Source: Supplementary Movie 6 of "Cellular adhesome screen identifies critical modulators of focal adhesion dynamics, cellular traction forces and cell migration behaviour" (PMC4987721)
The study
The authors use siRNA knockdown in MCF7 human breast cancer cells to look for genes that affect cell-matrix adhesions, then test chosen genes in cell migration and in the forces cells exert on their substrate.

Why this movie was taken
It is the mock-transfected control for the force measurements; companion movies show knockdowns. An MCF7-IGF1R cell (overexpressing the IGF1 receptor) sits on a hexagonal array of flexible PDMS pillars (2 µm wide, 4 µm centre to centre) stamped with fibronectin, part of it Alexa647-labelled. Red is mCherry-LifeAct (actin). The regular blue-cyan spots are the pillar array; its exact colour coding is not stated. White arrows give direction and size of the force calculated from pillar bending (precision about 2 nN); they are also drawn away from the cell. Serum-starved cells were stimulated with 100 ng/ml IGF1 and imaged by confocal microscopy every 5 min; the clock runs from 0 to 395 min. Scale bars: 20 nN and 10 µm.

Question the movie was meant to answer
How do the shape of a control cell and the forces it applies to the pillars behave over time under IGF1 stimulation?

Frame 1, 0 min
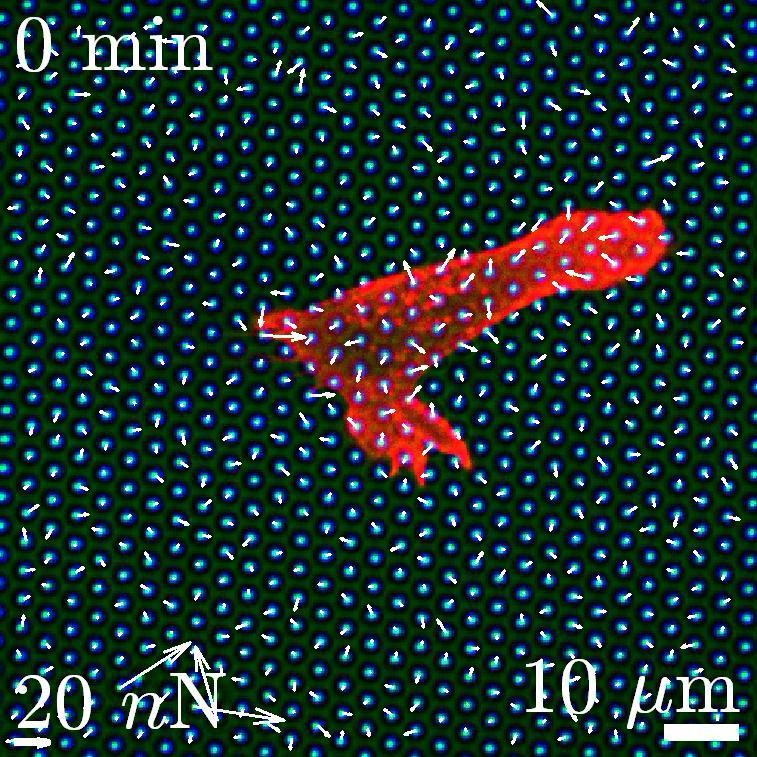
This single breast cancer cell grips fibronectin-coated pillar tops through integrins, which focal adhesion proteins link to actin. Myosin II normally pulls on that actin, so attached pillars bend inward, while actin polymerisation pushes the edge outward. In MDA-MB-231 breast cancer cells IGF1 induces lamellipodia through PI3K and Rac1, but parental MCF7 cells neither activated Rac1 nor formed lamellipodia (PMC3180068). The overexpressed receptor may change that here; the movie does not report it. This mock-transfected cell will show how shape and traction evolve with adhesion genes intact, the baseline for the knockdowns.

At the start of the clock the cell is already spread and polarised, about 55–60 µm long, with three extensions: a broad, blunt lobe, a narrow tip at the opposite end, and a side branch splitting into pointed projections. LifeAct is strongest in the lobe, the branch and along the margins, as expected where actin is dense at protrusions and in edge bundles; the central body is dimmer and speckled. Traction is modest and uneven: the clearest pull, roughly 25 nN, is at the narrow tip and points inward, and several pillars under the lobe also bend toward the body. Most other arrows resemble those on cell-free pillars, so they can't be read individually as force. The blunt lobe is probably the leading end, but one frame cannot establish direction.

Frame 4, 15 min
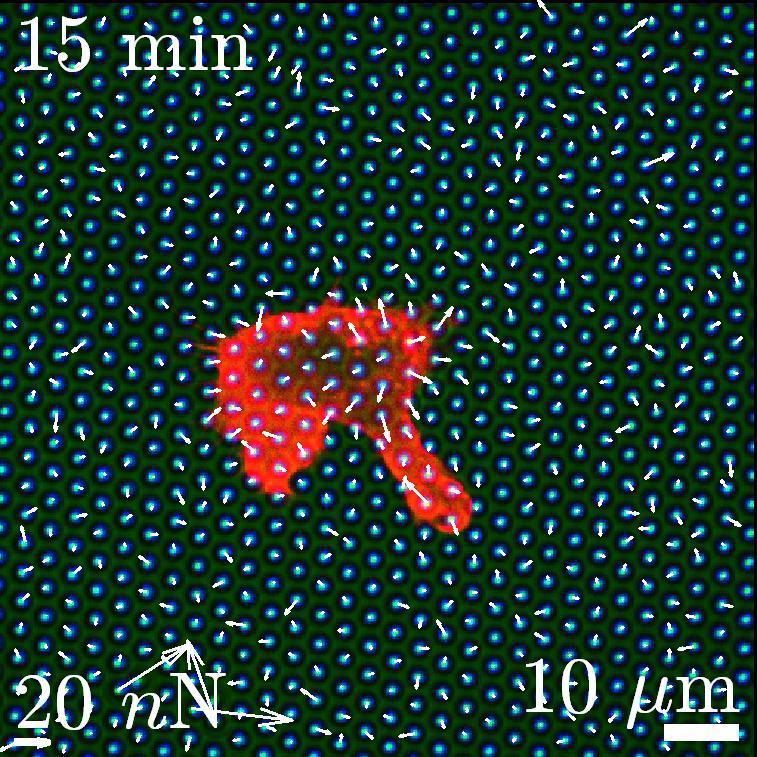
The cell drops its polarity and rebuilds it within 15 minutes, so my guess that the blunt lobe was the leading end now looks wrong. That arm shortened and narrowed, re-extended as a thin process, then pulled back nearly 30 µm in the last five minutes. So fast a loss suggests abrupt adhesion release and actomyosin recoil rather than gradual edge retreat. Pillars under the thinned arm had bent inward before it let go; once vacated, they show only background-sized arrows.

The opposite end pushed outward over the pillars and broadened into a LifeAct-rich lobe, and the strong inward pull at its old narrow tip faded as the edge passed it. The side branch collapsed to thin strands before a stout process extended nearby, now pulling one pillar inward at about 18 nN. Thin fibres fringe the compact body, probably retraction fibres or filopodia. This suggests brief, local traction and rapid adhesion turnover, plausibly aided by IGF1 signalling.

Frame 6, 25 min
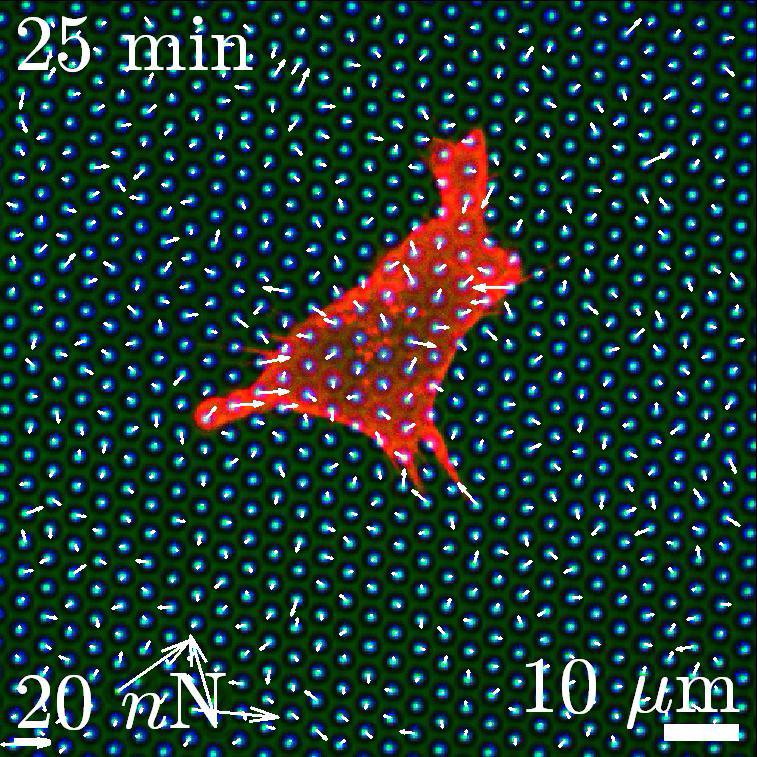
The cell repolarises again, moving its protrusive activity to the side whose arm had just recoiled. By 20 minutes it has withdrawn the LifeAct-rich lobe at the other end and pushed two extensions from the recoiled side. One reaches about 15–20 µm within five minutes, then lengthens and forks. Such speed suggests rapid actin assembly with quick new attachments, plausibly through IGF1-driven Rac activity, rather than slow spreading.

The stout side process first widens into a lobe, then collapses by 25 minutes into two thin strands. The pillar at one strand's tip is bent inward (about 18 nN), so this is probably a stretched remnant still held by its adhesions. Where the first lobe withdrew, a narrow process with a rounded tip has appeared; pillars along it pull inward at about 20 nN, opposed by about 25 nN at the shorter new extension. These opposing pulls, with LifeAct-rich concave margins between anchors, suggest actomyosin tension across the body. The longer forked extension shows little traction above background.

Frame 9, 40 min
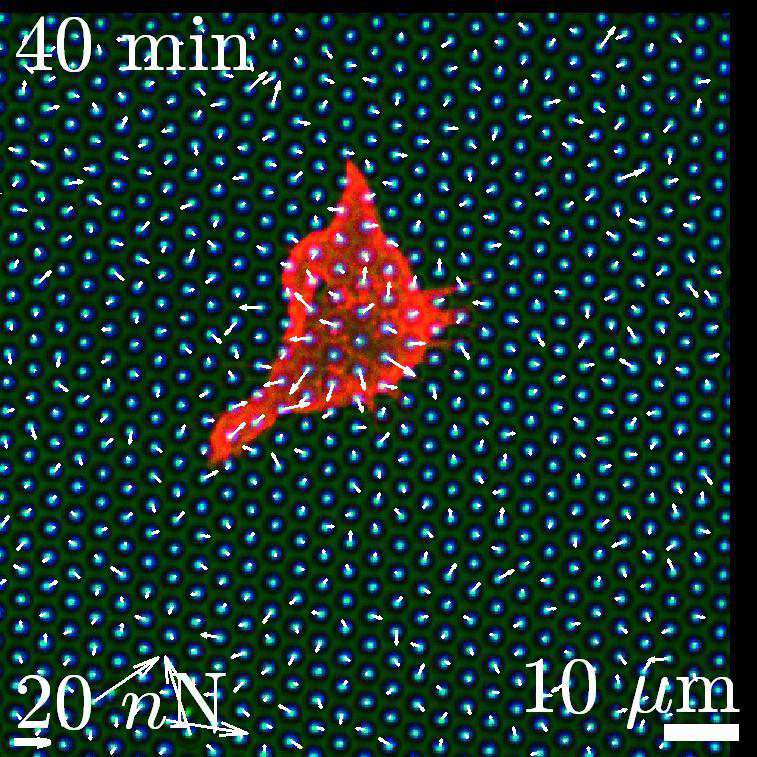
The cell runs another extend-grip-collapse cycle. By 30 minutes it loses the weakly pulling forked arm and the narrow rounded process, while a new arm grows from around the shorter extension that had pulled hard. Between the two side strands a stout, lobed process forms, so they were probably sites ready for regrowth, not just dying remnants.

At 35 minutes the cell is stretched across three anchors, with many pillars along the long arm bent inward at roughly 10–15 nN and stronger pull at the opposite end. Within five minutes the arm retreats about 25 µm and the side process collapses, leaving thin fibres, probably retraction fibres. Inward traction therefore doesn't guarantee a lasting anchor; actomyosin tension probably outpaced adhesion reinforcement.

The compact cell now extends a LifeAct-rich process from the previously pulling opposite end and a pointed projection elsewhere. Pillars beneath its body appear splayed outward, up to about 20 nN, perhaps through body pressure or optical distortion by a thicker cell.

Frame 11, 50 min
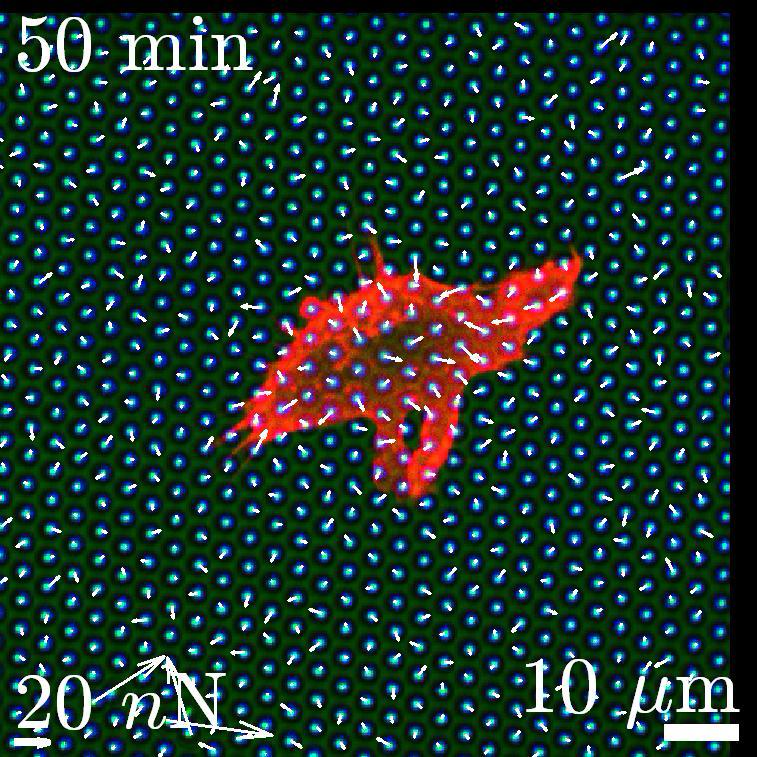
The cell stretches out on three arms, then drops one and shortens another, so the extend-grip-collapse cycle continues. By 45 minutes the pointed projection has grown into a round-tipped process, the existing process has lengthened, and the fringed side has sent out a new arm. Pillars near the arm bases are pulled inward at about 20 nN, so contractile tension across the body now opposes all three anchors. The outward splay under the compact body largely disappears as the cell stretches, which fits an effect of rounding but doesn't separate pressure from optical distortion.

By 50 minutes the round-tipped process has retreated nearly 20 µm and the older one over 10 µm, both leaving thin fibres, probably retraction fibres still attached to pillars. The third arm reorients or is replaced, and a new looped process encloses a cell-free gap, perhaps two protrusions that met. Inward pull is mostly weaker, about 10–15 nN, probably because anchors were lost. The body has shifted several micrometres toward the surviving arms, an early sign of net movement.

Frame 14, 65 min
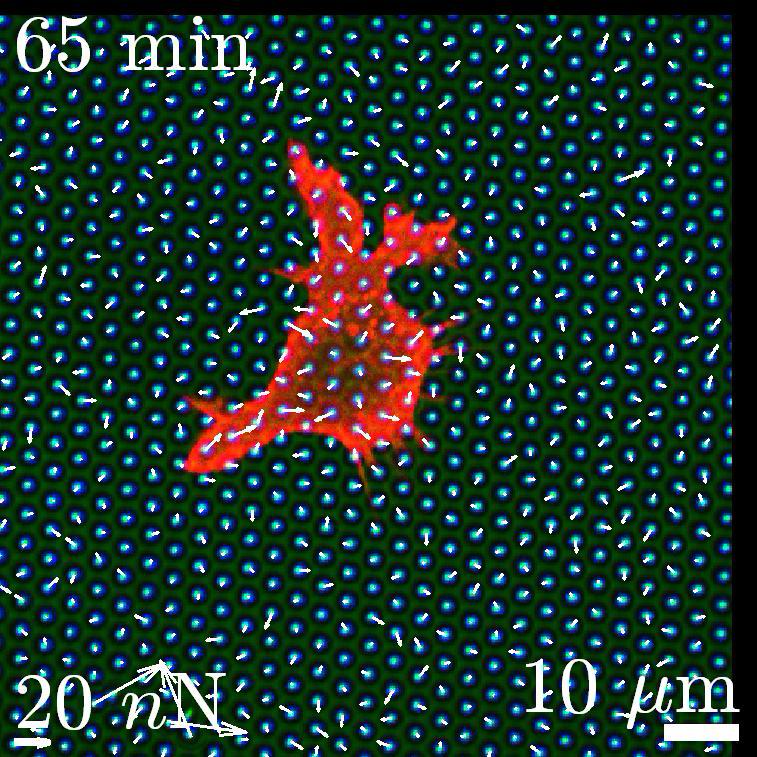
The cell swaps its supporting arms again. By 55 minutes it has withdrawn the two opposite ends, leaving thin fibres, while the looped process fills its gap and becomes a broad lobe, consistent with two protrusions merging. Pillars at the blunted corners bend inward at about 20 nN.

At 60 minutes the cell regrows an arm on each withdrawn side, so those sites probably kept adhesions or signalling that favour regrowth. The pillar at the tip of the round-ended one bends inward at about 20 nN, yet that arm and the broad lobe are gone five minutes later, again showing that clear inward traction doesn't secure an anchor.

Meanwhile, a forked, LifeAct-rich extension reaches nearly 20 µm from near a small bud, with traction barely above background, suggesting actin-driven protrusion ahead of strong coupling to adhesions. The other regrown arm survives, thickens and pulls at roughly 15–20 nN. The body has drifted back from the arms I thought it was following, so that shift was not persistent migration.

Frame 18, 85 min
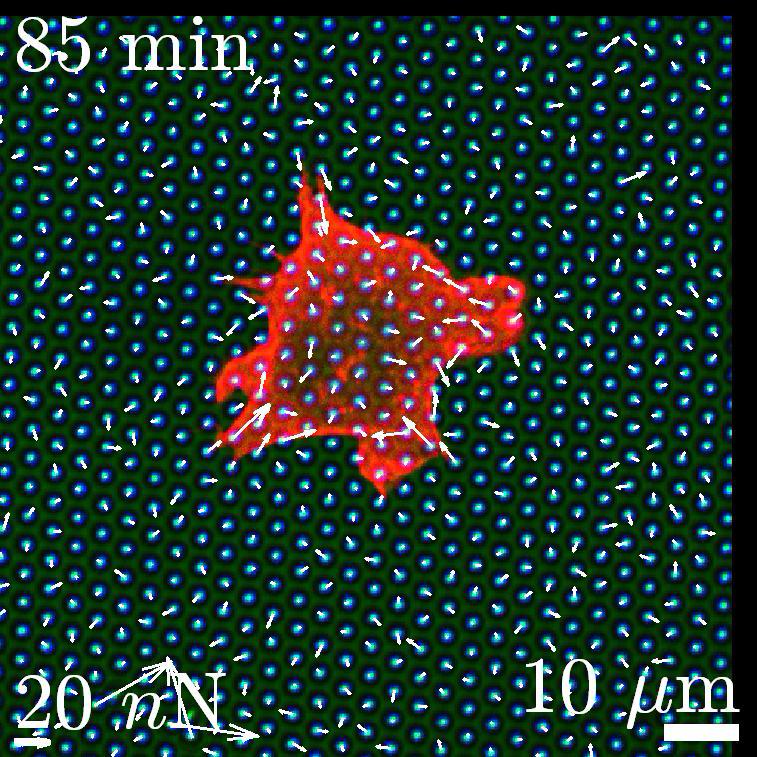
The cell shifts from a few long arms to a broad, four-cornered spread body, held by longer-lasting tension points while short lobes come and go between them. By 75 minutes it has absorbed or withdrawn both upper extensions and the lower arm, leaving thin, probably retraction, fibres at the corners. These corners keep loading: at 85 minutes pillars at three of them pull inward at roughly 20–30 nN, and LifeAct-rich concave margins between corners suggest contractile actin bundles linking the adhesions.

Protrusion stays restless. A rounded lobe appears by 70 minutes and is gone by 85, while another grows on the opposite flank with modest inward pull. One corner extends a process at 75 minutes, pulling a single pillar at about 40 nN, then withdraws it within five minutes, yet keeps its grip and bears a new lobe by 85. My earlier point that strong traction doesn't secure an anchor therefore needs refining: arms collapse, but adhesions at their bases can apparently persist. The body has barely moved.

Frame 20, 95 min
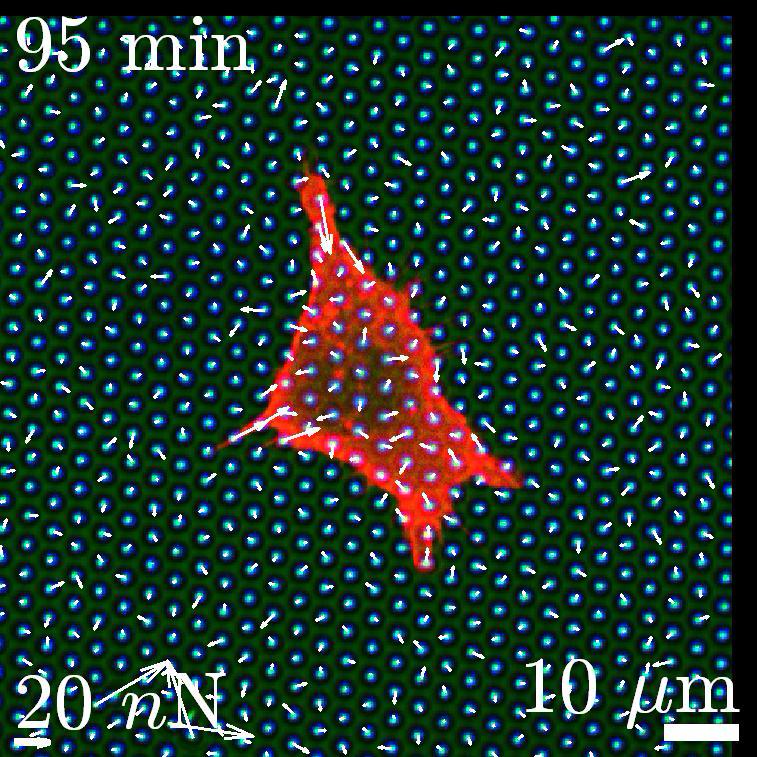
The cell changes from a four-cornered spread body into an elongated one about 55 µm long, keeping two tension corners and giving up the others. By 90 minutes the flank lobe narrows and its end pillar bends inward at about 23 nN. Five minutes later the lobe is gone, leaving thin fibres along a retracted edge, another loaded anchor lost.

Meanwhile the end with the small lobe advances about 10 µm by 90 minutes, then mostly stalls as a two-pronged front. Traction there stays near or little above background, and the strong pull at its former corner fades as the front moves past, consistent with protrusion outrunning strong adhesion coupling.

The opposite corner shortens, then regrows a LifeAct-rich arm in the same place, pulling at up to about 30 nN. The lower side corner tapers to a strand but still pulls at roughly 20–25 nN. Persistence is therefore selective, lasting at two corners but not all, as I had implied. The body shifts several micrometres toward the new front, too little to call migration.

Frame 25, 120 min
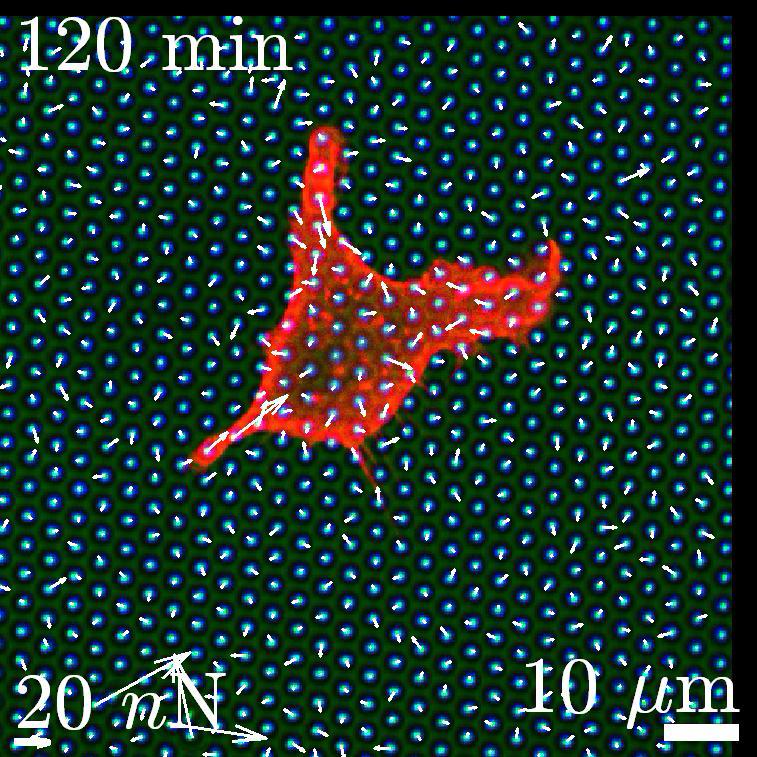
The cell reverses its spread, giving up the two-pronged front and building arms elsewhere while one side corner holds its load. That front collapses to thin fibres by 100 minutes, regrows as two lobes by 110, then withdraws again by 120. Lobes also come and go at the opposite shoulder and beside the loaded corner, so protrusion is still not confined to one leading edge.

The side corner keeps pulling at roughly 25–35 nN throughout, even as its lobe retracts and a thicker LifeAct-rich arm forms, so its adhesions are probably reinforced or rapidly replaced under tension. The other persistent corner is less secure than I implied: its arm is lost by 100 minutes and its pull weakens, but a fibre remains and an arm regrows there by 115, pulling at about 20 nN by 120. Retained adhesions may guide such regrowth.

In the last five minutes the shoulder extends an arm nearly 20 µm, bending pillars inward only about 10 nN, again suggesting protrusion before strong coupling. There is still no sustained migration.

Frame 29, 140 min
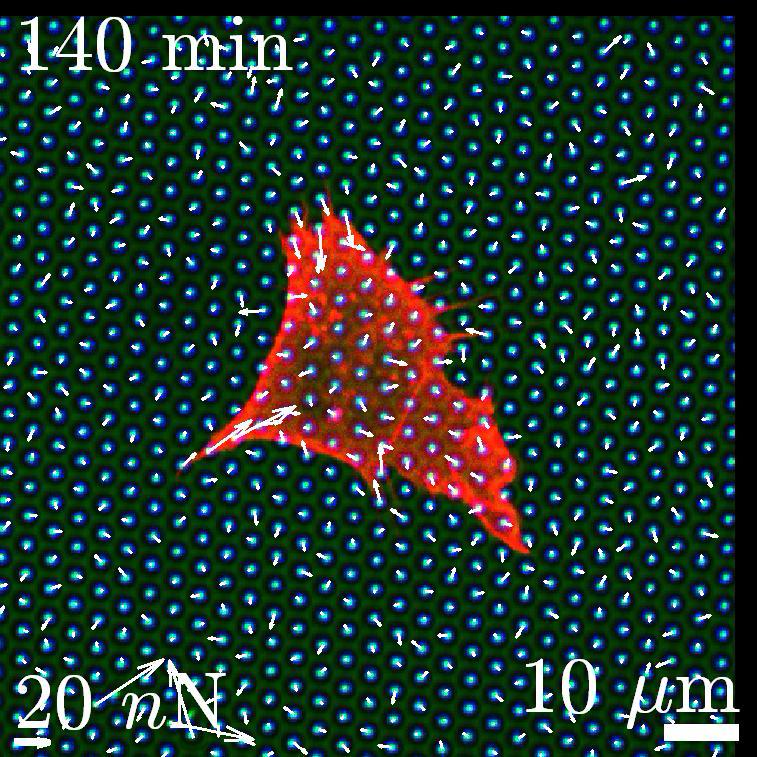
The cell relocates its protrusions again while holding tension at established corners. The shoulder arm frays into spikes as its pillars load inward to roughly 10–17 nN, then retracts over about 10 minutes, leaving thin fibres. This slower loss suggests progressive adhesion release rather than one abrupt detachment.

Where the two-pronged front had collapsed, a new arm grows by 130 minutes and pulls at about 20–25 nN, supporting regrowth at retained adhesions. By 140 it has withdrawn to fibres, though a pillar at its base stays bent at about 15 nN. A broad LifeAct-rich lobe now extends from the adjoining flank, with little traction above background. A thin LifeAct line follows the previous concave margin inside the cell, probably a leftover edge bundle that the new protrusion advanced beyond.

The top arm collapses, regrows and shortens again, yet its base pulls at about 20–25 nN. The tapered side corner still bears roughly 25–30 nN, so adhesion-supported tension outlasts individual protrusions.

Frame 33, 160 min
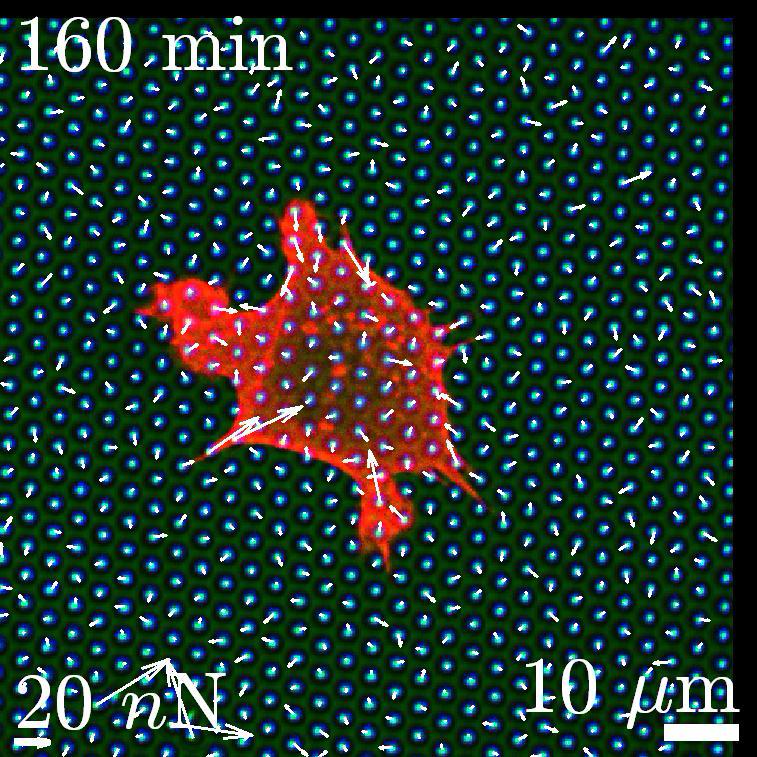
The cell moves its protrusive activity to the opposite flank while its established corners keep, or raise, their load. The low-traction lobe throws out a bulbous tip by 145 minutes, then narrows and withdraws over about 15 minutes to thin strands and a fringed, concave margin. From 150 minutes, the previously concave flank sends out small lobes that become a broad LifeAct-rich lobe reaching about 15 µm, with traction still near background. A LifeAct line again marks the former margin behind it, supporting the idea that protrusions advance past an older contractile edge bundle.

The small fibre-bearing corner opposite the top pulls about 15–17 nN until 150 minutes, then about 30 nN as it regrows a lobed process, suggesting retained adhesions that strengthen during regrowth. The tapered corner briefly grows and loses a foot, yet bears roughly 30–40 nN throughout, somewhat more than I last estimated. The top retracts and regrows a finger, while its shoulder pulls about 25 nN. The body barely moves, probably because these opposing anchors hold it.

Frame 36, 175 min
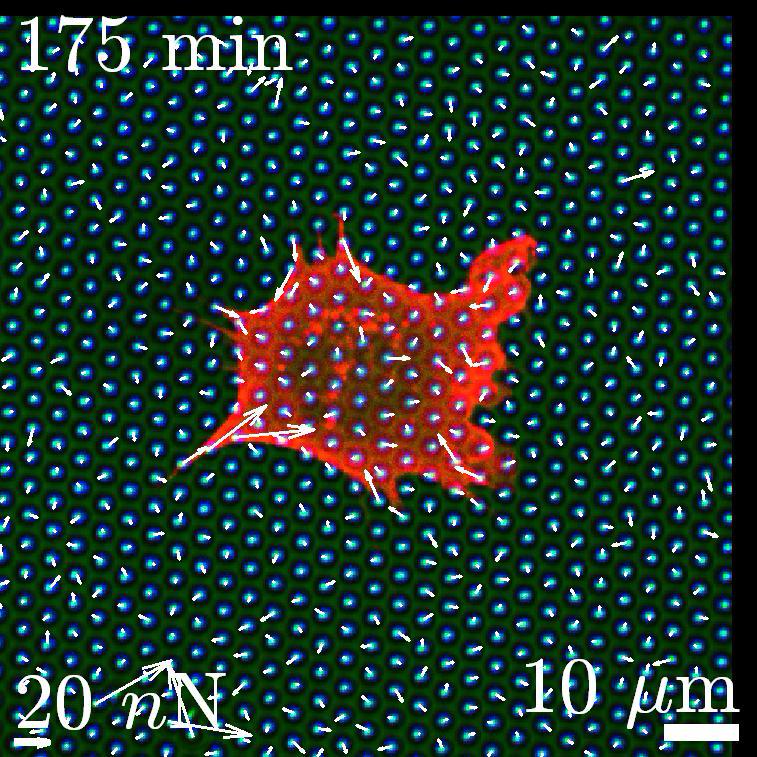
The cell moves protrusion across to the fringed flank while its opposite tapered corner carries the heaviest load, a provisional front-rear arrangement. The previous broad lobe narrows to an arm by 165 minutes, then to a point whose pillar bends inward at about 15 nN, then to thin fibres. From 170 minutes, two LifeAct-rich processes extend roughly 10 µm from the fringed flank, the lower at that flank's own fibre-bearing corner. By 175 the edge between them has advanced into a scalloped front, probably branched-actin protrusion, with only weak traction at its outermost pillars but about 20 nN behind its lower lobe.

At the neighbouring corner opposite the top, the lobed process lengthens by 165 minutes, then collapses within five minutes; its base pulls near 30 nN through 170 and 20 nN at 175, so adhesions again outlast the arm. The tapered corner bears about 40–45 nN on its two strongest pillars; its missing large arrows at 165 may reflect incomplete force readout, since some background arrows also drop out. The main body has hardly moved, so this is not yet migration.

